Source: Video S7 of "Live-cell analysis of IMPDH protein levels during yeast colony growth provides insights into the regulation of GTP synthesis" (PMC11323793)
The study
The authors film budding yeast (S. cerevisiae) confined to a monolayer in a constant-flow microfluidic device. They follow the level of Imd2, an isoform of IMP dehydrogenase (an enzyme of GTP synthesis), in living cells under different media and drug treatments.

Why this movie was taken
It is the no-drug channel of an experiment testing doses of the IMPDH inhibitor mycophenolic acid. Strain KES002 is perfused with synthetic complete medium, without additives, at 30°C. The single panel appears to be a merge of DIC, green and red; the overlay colours are not stated. Green is Imd2-GFP. Red is Nhp6A-TagRFP-T, which marks nuclei and is also used to identify dead cells (very bright red signal). Yellow would be green plus red. In the paper's setup the medium enters from the right. Images were taken with a 40× objective at one focal plane, normally every 30 min; whether this file keeps every time point is unsure. No clock or scale bar is visible in the supplied frames.

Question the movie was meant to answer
How do individual untreated cells bud, and do their shape and fluorescence change over time in the chamber?

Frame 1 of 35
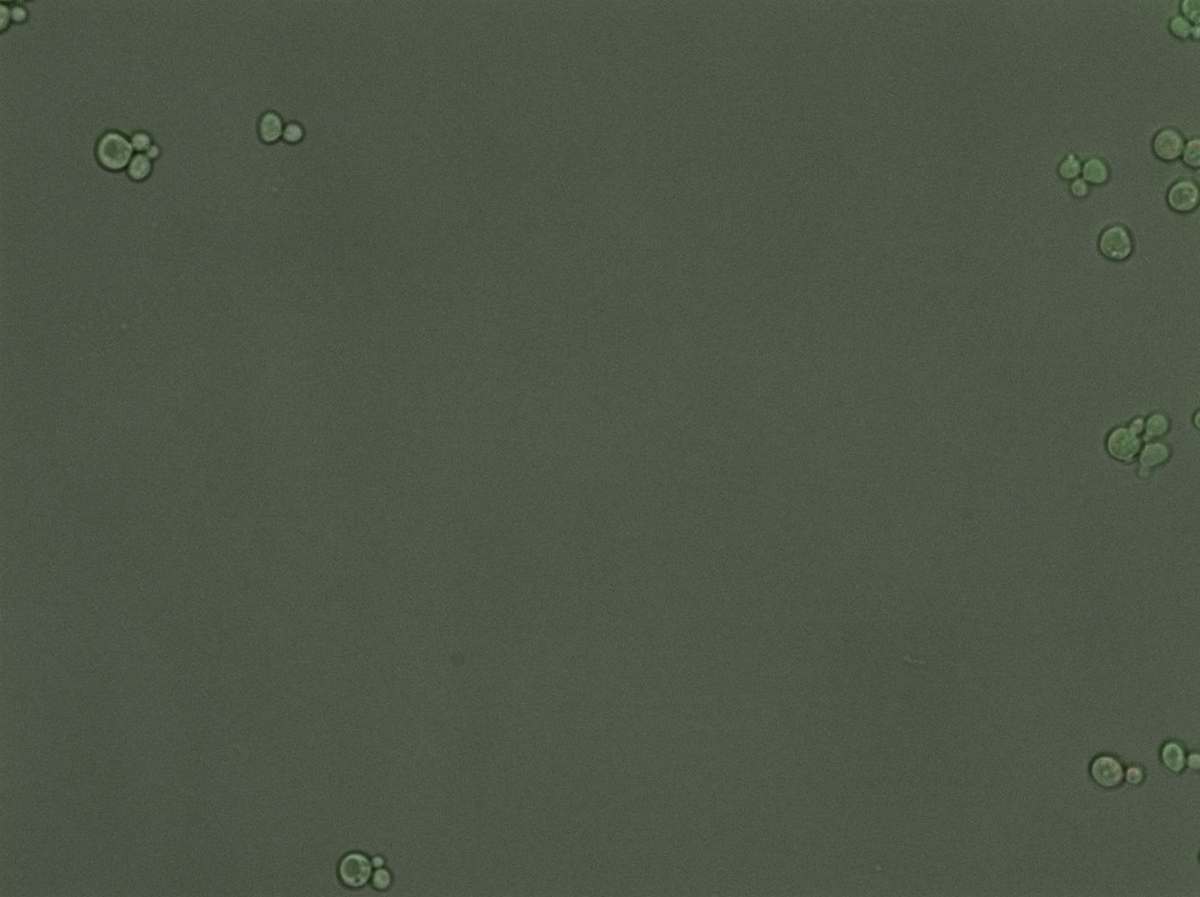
These are budding yeast founders confined to one layer, where steady medium flow feeds them and daughters must spread sideways. Each mother grows a bud at a polarized site, sends a nucleus into it, then divides at the neck, so cells enlarge only modestly and the population grows mainly by adding buds. Growth demands GTP for RNA synthesis and translation. IMP dehydrogenase commits IMP to that pathway, and from other work yeast raises the inducible isoform, Imd2, when GTP runs short, because low GTP shifts transcription of *IMD2* to a start site that yields functional mRNA. Imd2-GFP therefore reports how much enzyme each cell has accumulated. Without mycophenolic acid, this chamber shows the baseline against which drug-treated cells are compared: budding, shape, Imd2 level and survival.

The founders are sparse and uncrowded now. Most groups pair large round or oval cells with smaller buds or daughters, and one cell in a cluster carries a tiny pointed bud, suggesting they are already cycling, out of step with one another. Imd2-GFP appears low, only slightly above background, though the merged DIC makes weak signal hard to judge. Nhp6A-TagRFP-T is faint, visible as specks in a few cells, and no cell has the very bright signal that marks death.

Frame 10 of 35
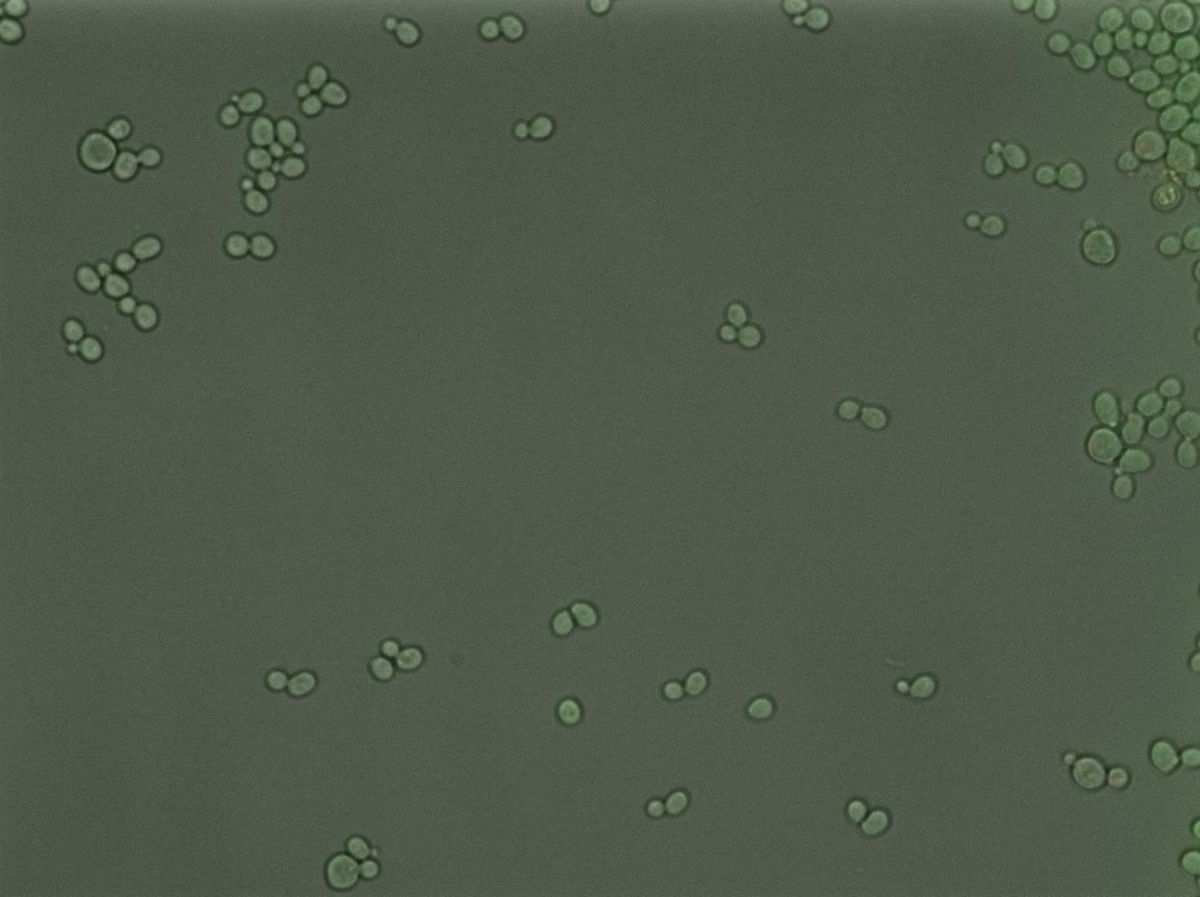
The untreated cells are dividing repeatedly, so their basal GTP supply supports steady growth. One pair of cells has become a cluster of about ten, and many cells carry small buds. Cells are also being redistributed: some groups lose members, while isolated pairs turn up in empty areas and then bud there. Daughters that separate at the neck are probably carried off by the flow and wedge elsewhere, so the local count mixes birth, loss and arrival.

The large founders enlarge little, putting new growth into buds. One solitary founder stayed unbudded for most of the interval and shows a small bud only near the end, perhaps because it is old or recovering from loading. Its unbudded neighbour beside the upstream crowd abruptly shrinks and turns granular, with Nhp6A-TagRFP-T specks nearby, suggesting death without drug. Imd2-GFP shows no clear induction; the stronger haze around crowded cells may be out-of-focus light.

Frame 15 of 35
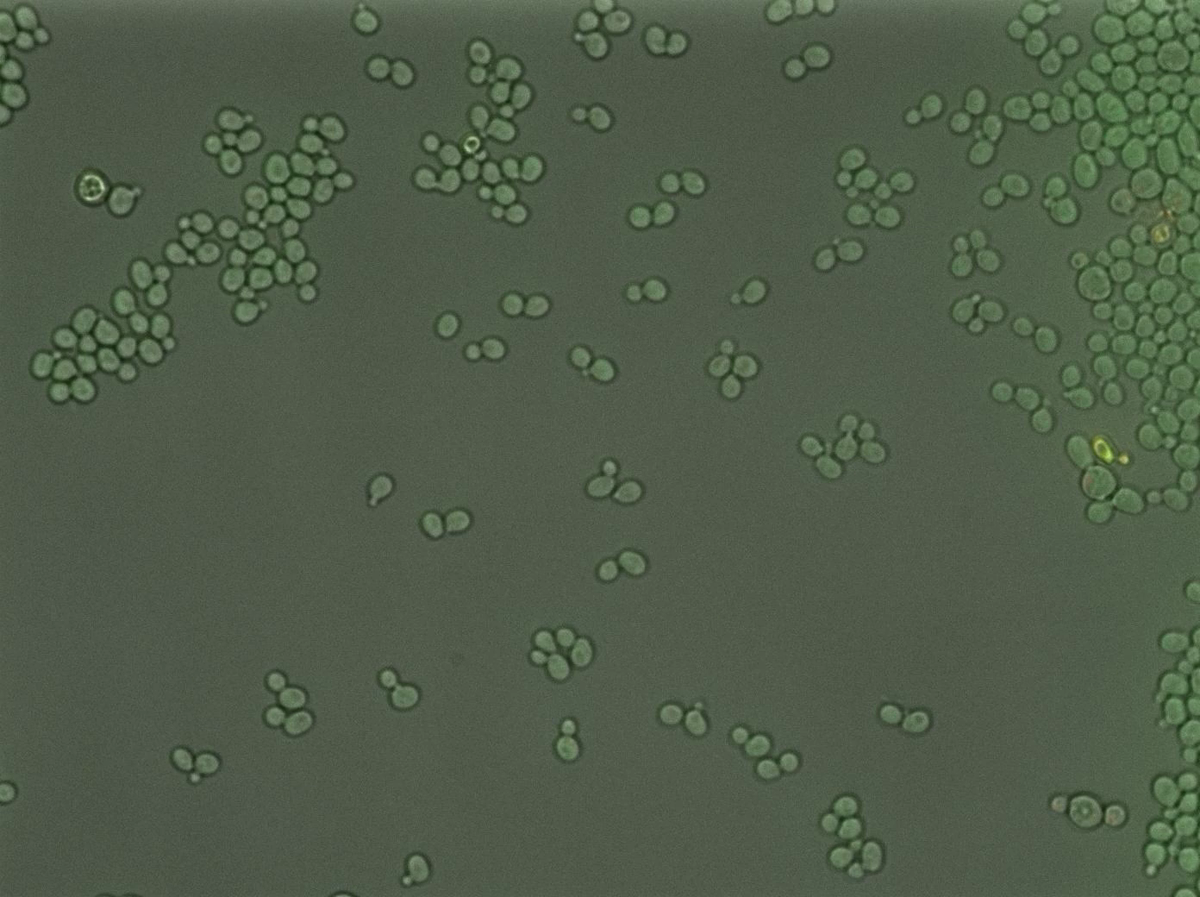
The population is now in rapid clonal growth, with division outpacing a few deaths. Two central pairs, uncrowded and easy to follow, have each become groups of about six or seven cells counting buds, so GTP supply still supports repeated cycles. Upstream, the separate groups have merged into a nearly continuous sheet, probably through local division plus cells pushed in from beyond the view. New pairs across the middle suggest continued seeding by flow.

Several large founders share little in this. One still holds the daughter it carried at the start, hardly larger, while its second bud grows slowly to nearly that size, so it is cycling slowly rather than stopped. The solitary founder's bud stays tiny. The upper-left founder has abruptly shrunk and turned granular, probably dying. The earlier granular cell upstream stays shrunken, supporting death. Beside the large founder in the middle upstream group, a shrivelled cell and its bud-like partner are now intensely bright in both channels, and a small cell in the upper-middle colony has a bright rim. Both fit the Nhp6A-TagRFP-T death criterion; the GFP may be autofluorescence rather than Imd2. Isolated living cells still show no Imd2-GFP induction.

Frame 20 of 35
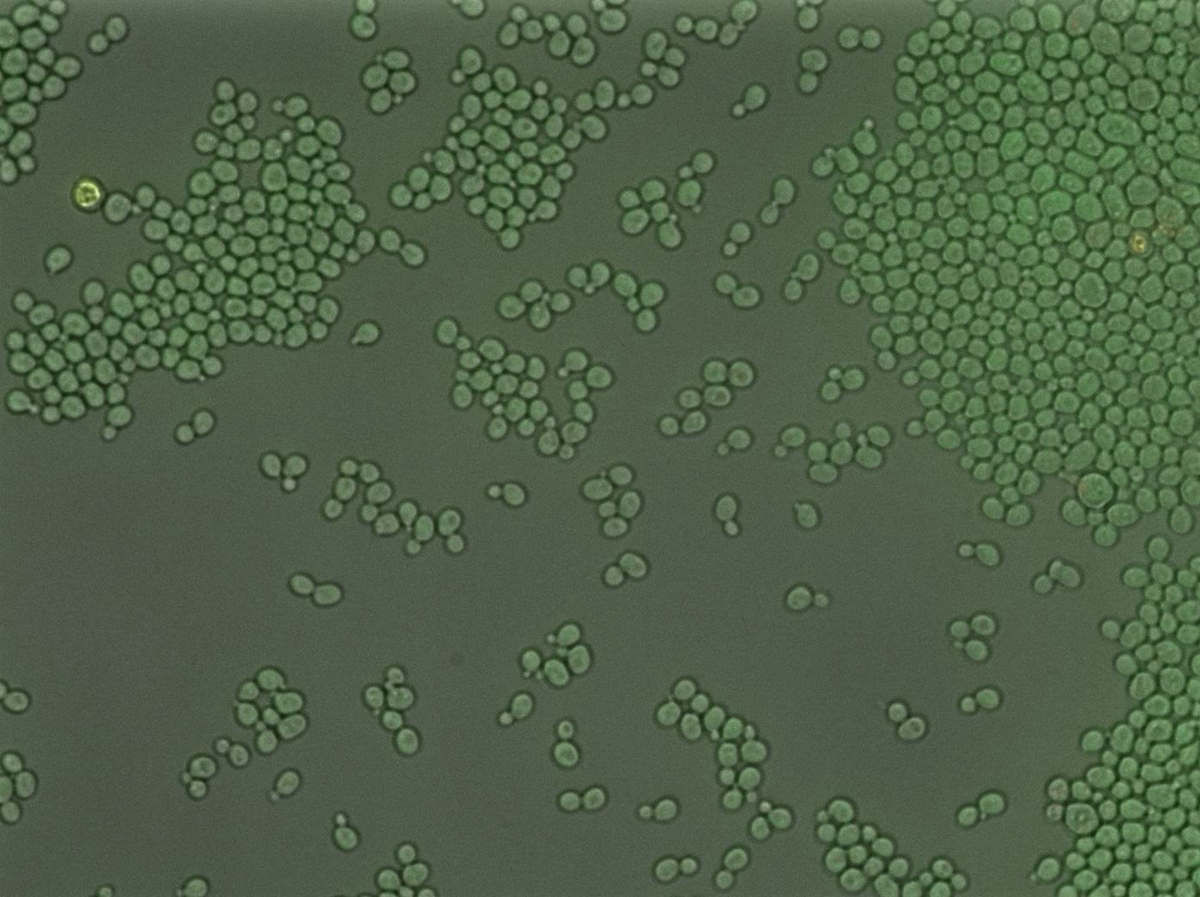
The population has moved from scattered clones to sheets that expand by division and absorb their neighbours. Upstream, the crowd fills its gaps, advances downstream and takes in several outlying groups; the clone farthest downstream has nearly doubled its area. Daughters trapped in one layer push the cells ahead outward, and contact pressure packs the interior into polygons. Small groups divide just as readily when they keep their cells: one at the lower left goes from four to about nine. The lower central one shows no net growth despite budding, because a pair has left its edge, probably taken by the flow.

The upper-left founder turns intensely bright in both channels about halfway through, confirming the death suspected earlier. The bright corpse beside the large upstream founder vanished at once, and another in the upper-middle colony flared and then disappeared, so the flow probably clears loosely held dead cells. The large upstream founder persists at much the same size.

Imd2-GFP now looks stronger inside the upstream sheet than in isolated cells, which stand no further above the surrounding medium than at the start. Crowding could be raising enzyme levels as cells compete for medium, but overlapping out-of-focus light could also contribute.

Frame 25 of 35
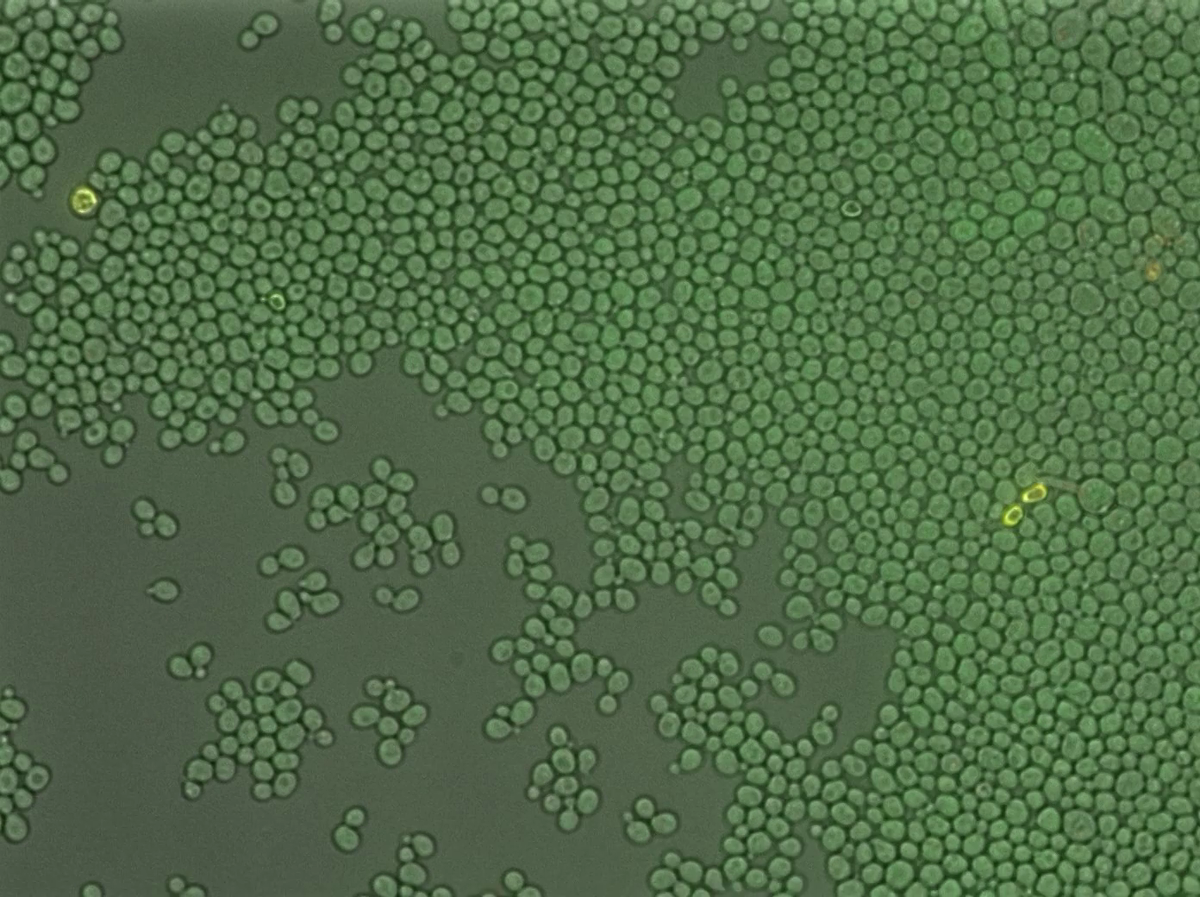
Division has turned the upstream sheet into a continuous layer across most of the chamber. Its lobes fuse first, then it advances downstream and joins the upper colonies, while smaller groups grow and merge. Far-downstream cells still bud in open space and the lower-left clone more than doubles, partly by absorbing a neighbouring group, so untreated cells still make enough GTP for division.

Death remains rare. Beside the persisting large upstream founder, two neighbours first become pale outlines, then shrink over several frames as both channels brighten, mainly at their rims. This suggests membrane failure and condensation; rim signal does not look like nuclear Nhp6A-TagRFP-T, so autofluorescence probably contributes. Hemmed in, these corpses are not washed away: they shift two to three cell widths downstream past the fixed founder, then stop by the interval's end.

The Imd2-GFP overlay stays strongest upstream, including a patch of large, elongated cells, while the densely packed downstream colony is dimmer. It climbs gradually inward from the sheet's edge, and a fading haze extends into the empty medium outside. Out-of-focus light therefore probably explains much of the gradient, though time spent crowded may add to it.

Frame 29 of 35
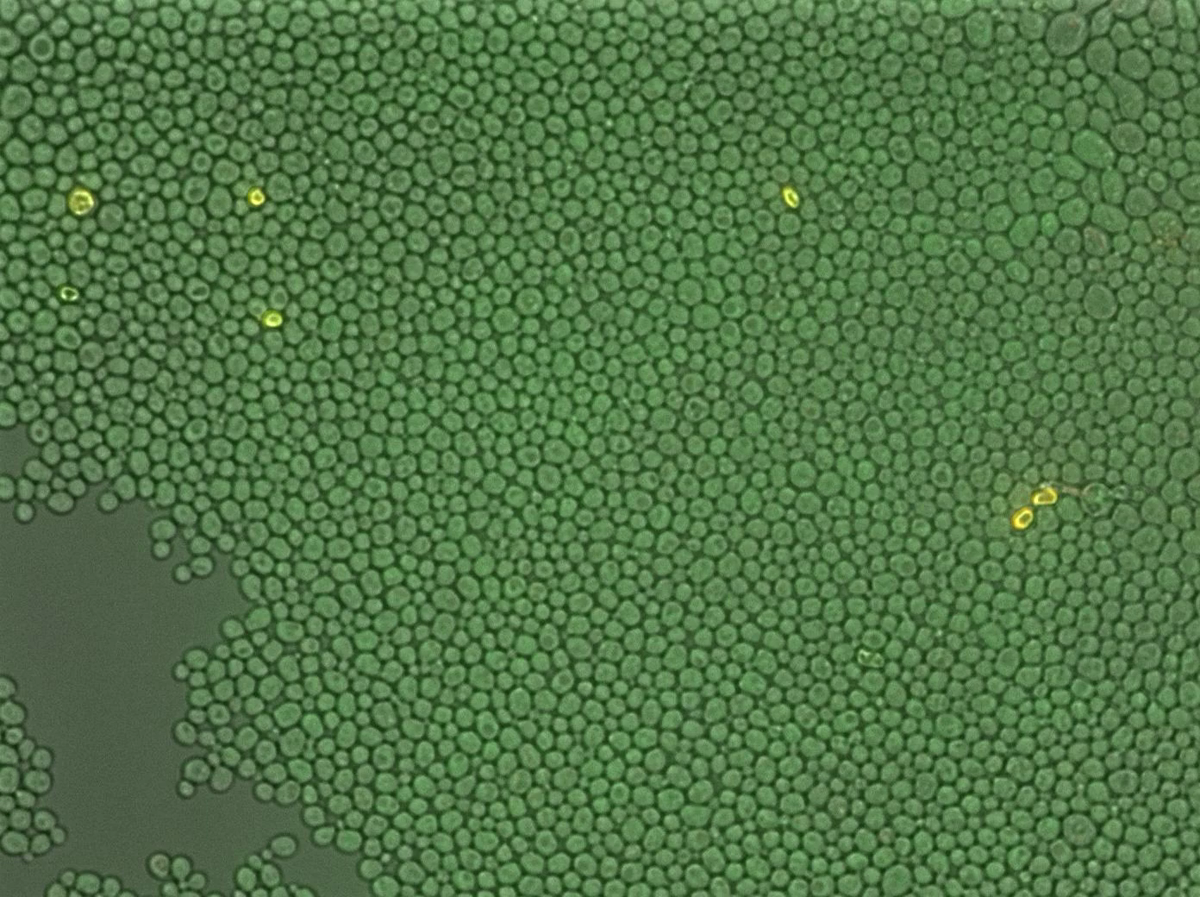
The sheet's growth is now closing the chamber: open space across the lower middle shrinks to one downstream pocket. Far-upstream landmarks, including the large founder and the large elongated cells, barely move, while cells nearer the front advance by up to about two cell widths per frame. Divisions throughout the monolayer probably add up, so each cell pushes those downstream. The outlying clones keep budding, then are swallowed nearly in place.

More cells die inside the packed layer, still rarely. Three shrink from pale rings into small bodies bright in both channels, and two new rings appear. The corpses beside the large founder become brighter in the Nhp6A-TagRFP-T channel relative to the GFP channel, and now stay almost in place, as do the cells around them.

The engulfed clones and the gaps between their cells brighten together within a frame or so. That favours a large contribution from neighbours' out-of-focus light over rapid Imd2 induction, although a modest rise in Imd2-GFP remains possible.

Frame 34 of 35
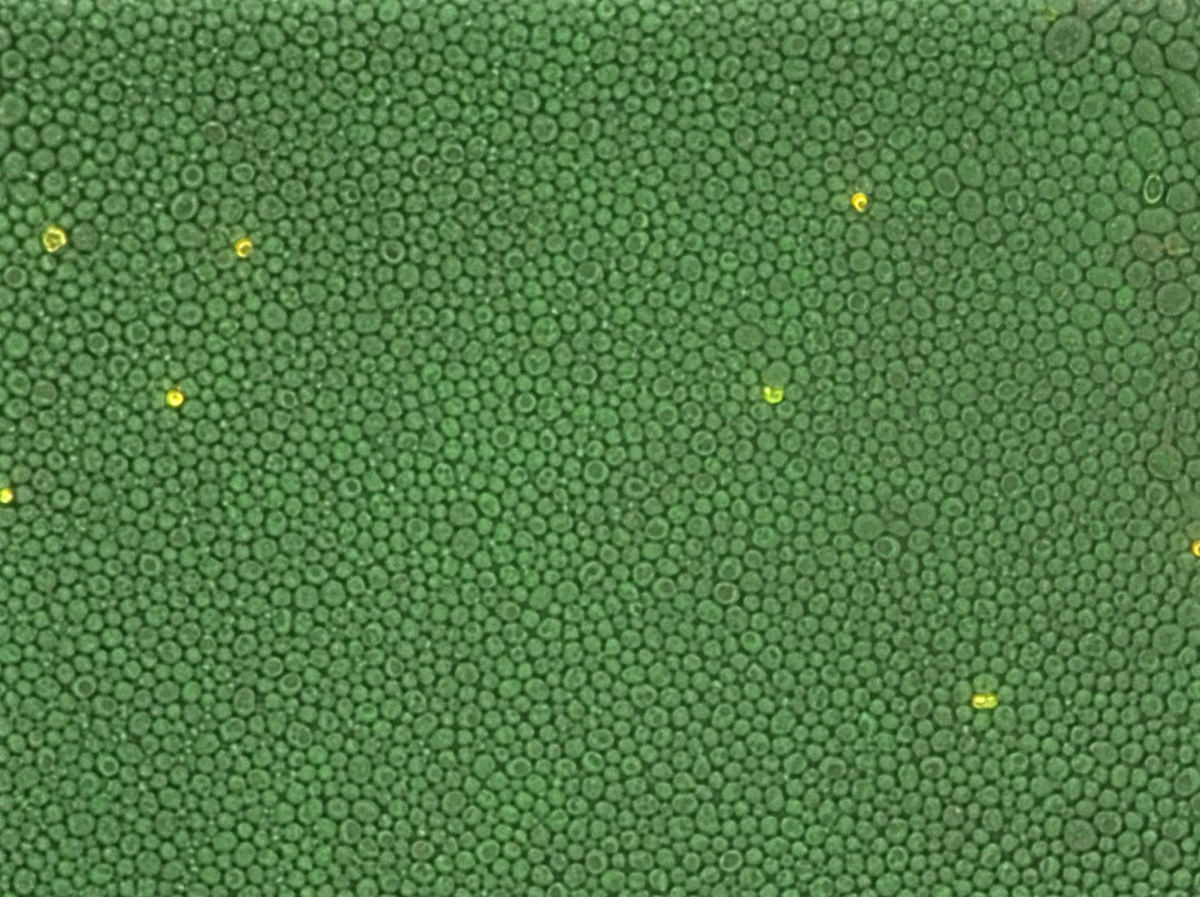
The untreated yeast have now run out of open space, and with it the pushing changes direction. Two frames into the interval, cells advancing from upstream seal the last pocket. In the frame of sealing, the corpses nearest the front serve as passive markers moving nearly three cell widths downstream; they slow to half that in the next frame and then nearly stop. From the same moment those upstream turn back toward the medium inlet, and the pair beside the large founder moves two to three cell widths per frame to the chamber's visible edge. Continued division probably now meets resistance downstream and relieves pressure upstream, so free space, more than flow, seems to steer the sheet. That qualifies my earlier picture of purely downstream pushing.

Death stays rare: a cell in the middle of the sheet collapses into a body bright in both channels, a pale ring lower upstream condenses likewise, two more do so near the closing front, and several new pale rings are possible early deaths.

Living cells look smaller and tighter, though a focus change could contribute and hides small buds. The Imd2-GFP overlay is now stronger centrally than upstream, so longer crowding alone does not explain it. It rises slightly across the full chamber. In other confined yeast, pressure concentrates even a constitutively made GFP (PMC11809470), so this need not mean induction.

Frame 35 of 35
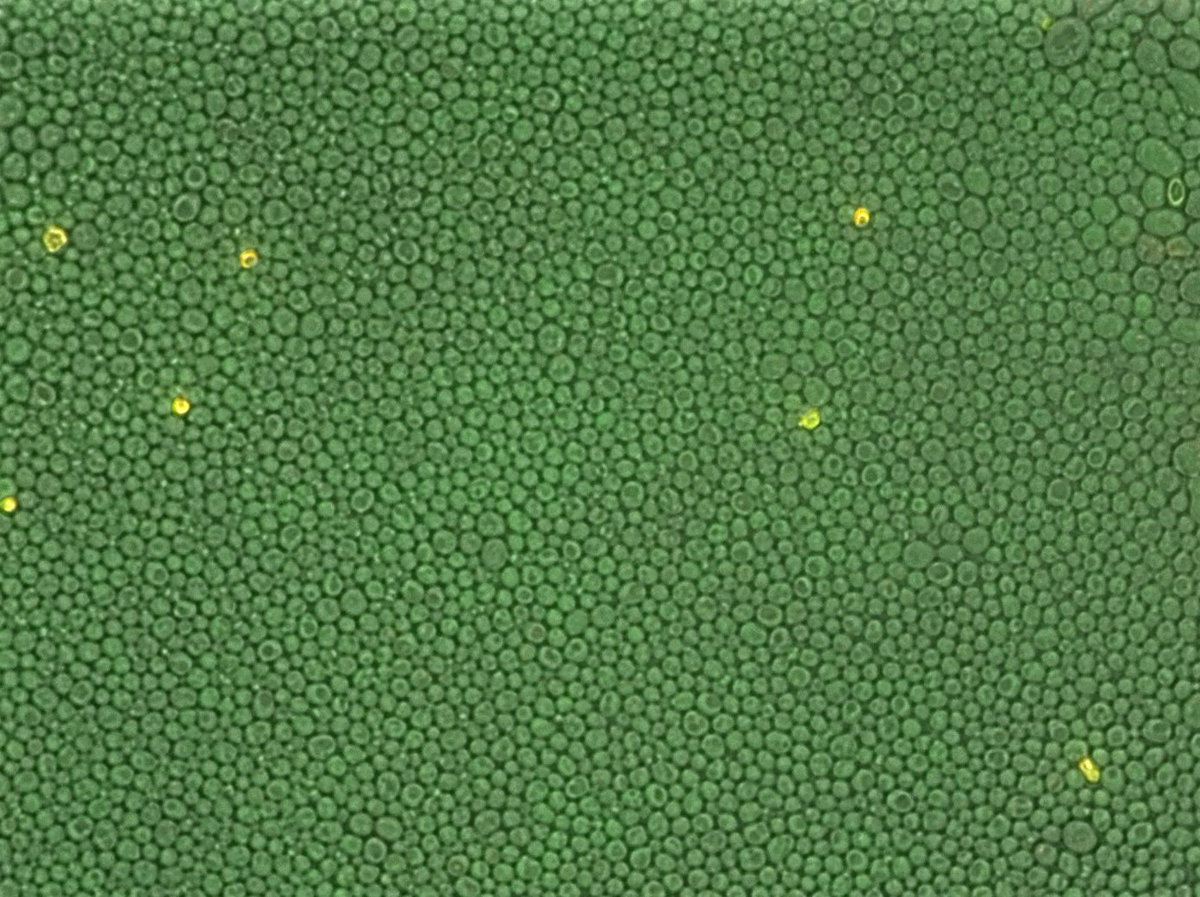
The packed yeast are still growing, and the sheet now vents the new cells back toward the medium inlet. The corpses act as passive markers: those downstream barely shift, one in mid-sheet moves about two cell widths, and the bright pair low on the upstream side travels farthest, about six, and rotates, while another leaves the view upstream. Flow runs the other way and would not produce this gradient. The spacing between the two fastest-moving corpses widens by about a fifth, which fits division adding up across the layer, with shear turning the pair. This supports the earlier view that open space, more than flow, steers the sheet.

A large granular cell low upstream holds its place as its neighbours slide past, so it is probably wedged between floor and roof.

No new bright corpse appears within the sheet. A small body beside a very large cell at the upstream margin brightens further in both channels and may be dying, while the pale ring far upstream has not condensed. Living cells keep their shape and show no clear Imd2-GFP change, so crowding has neither visibly stopped growth nor clearly induced the enzyme.

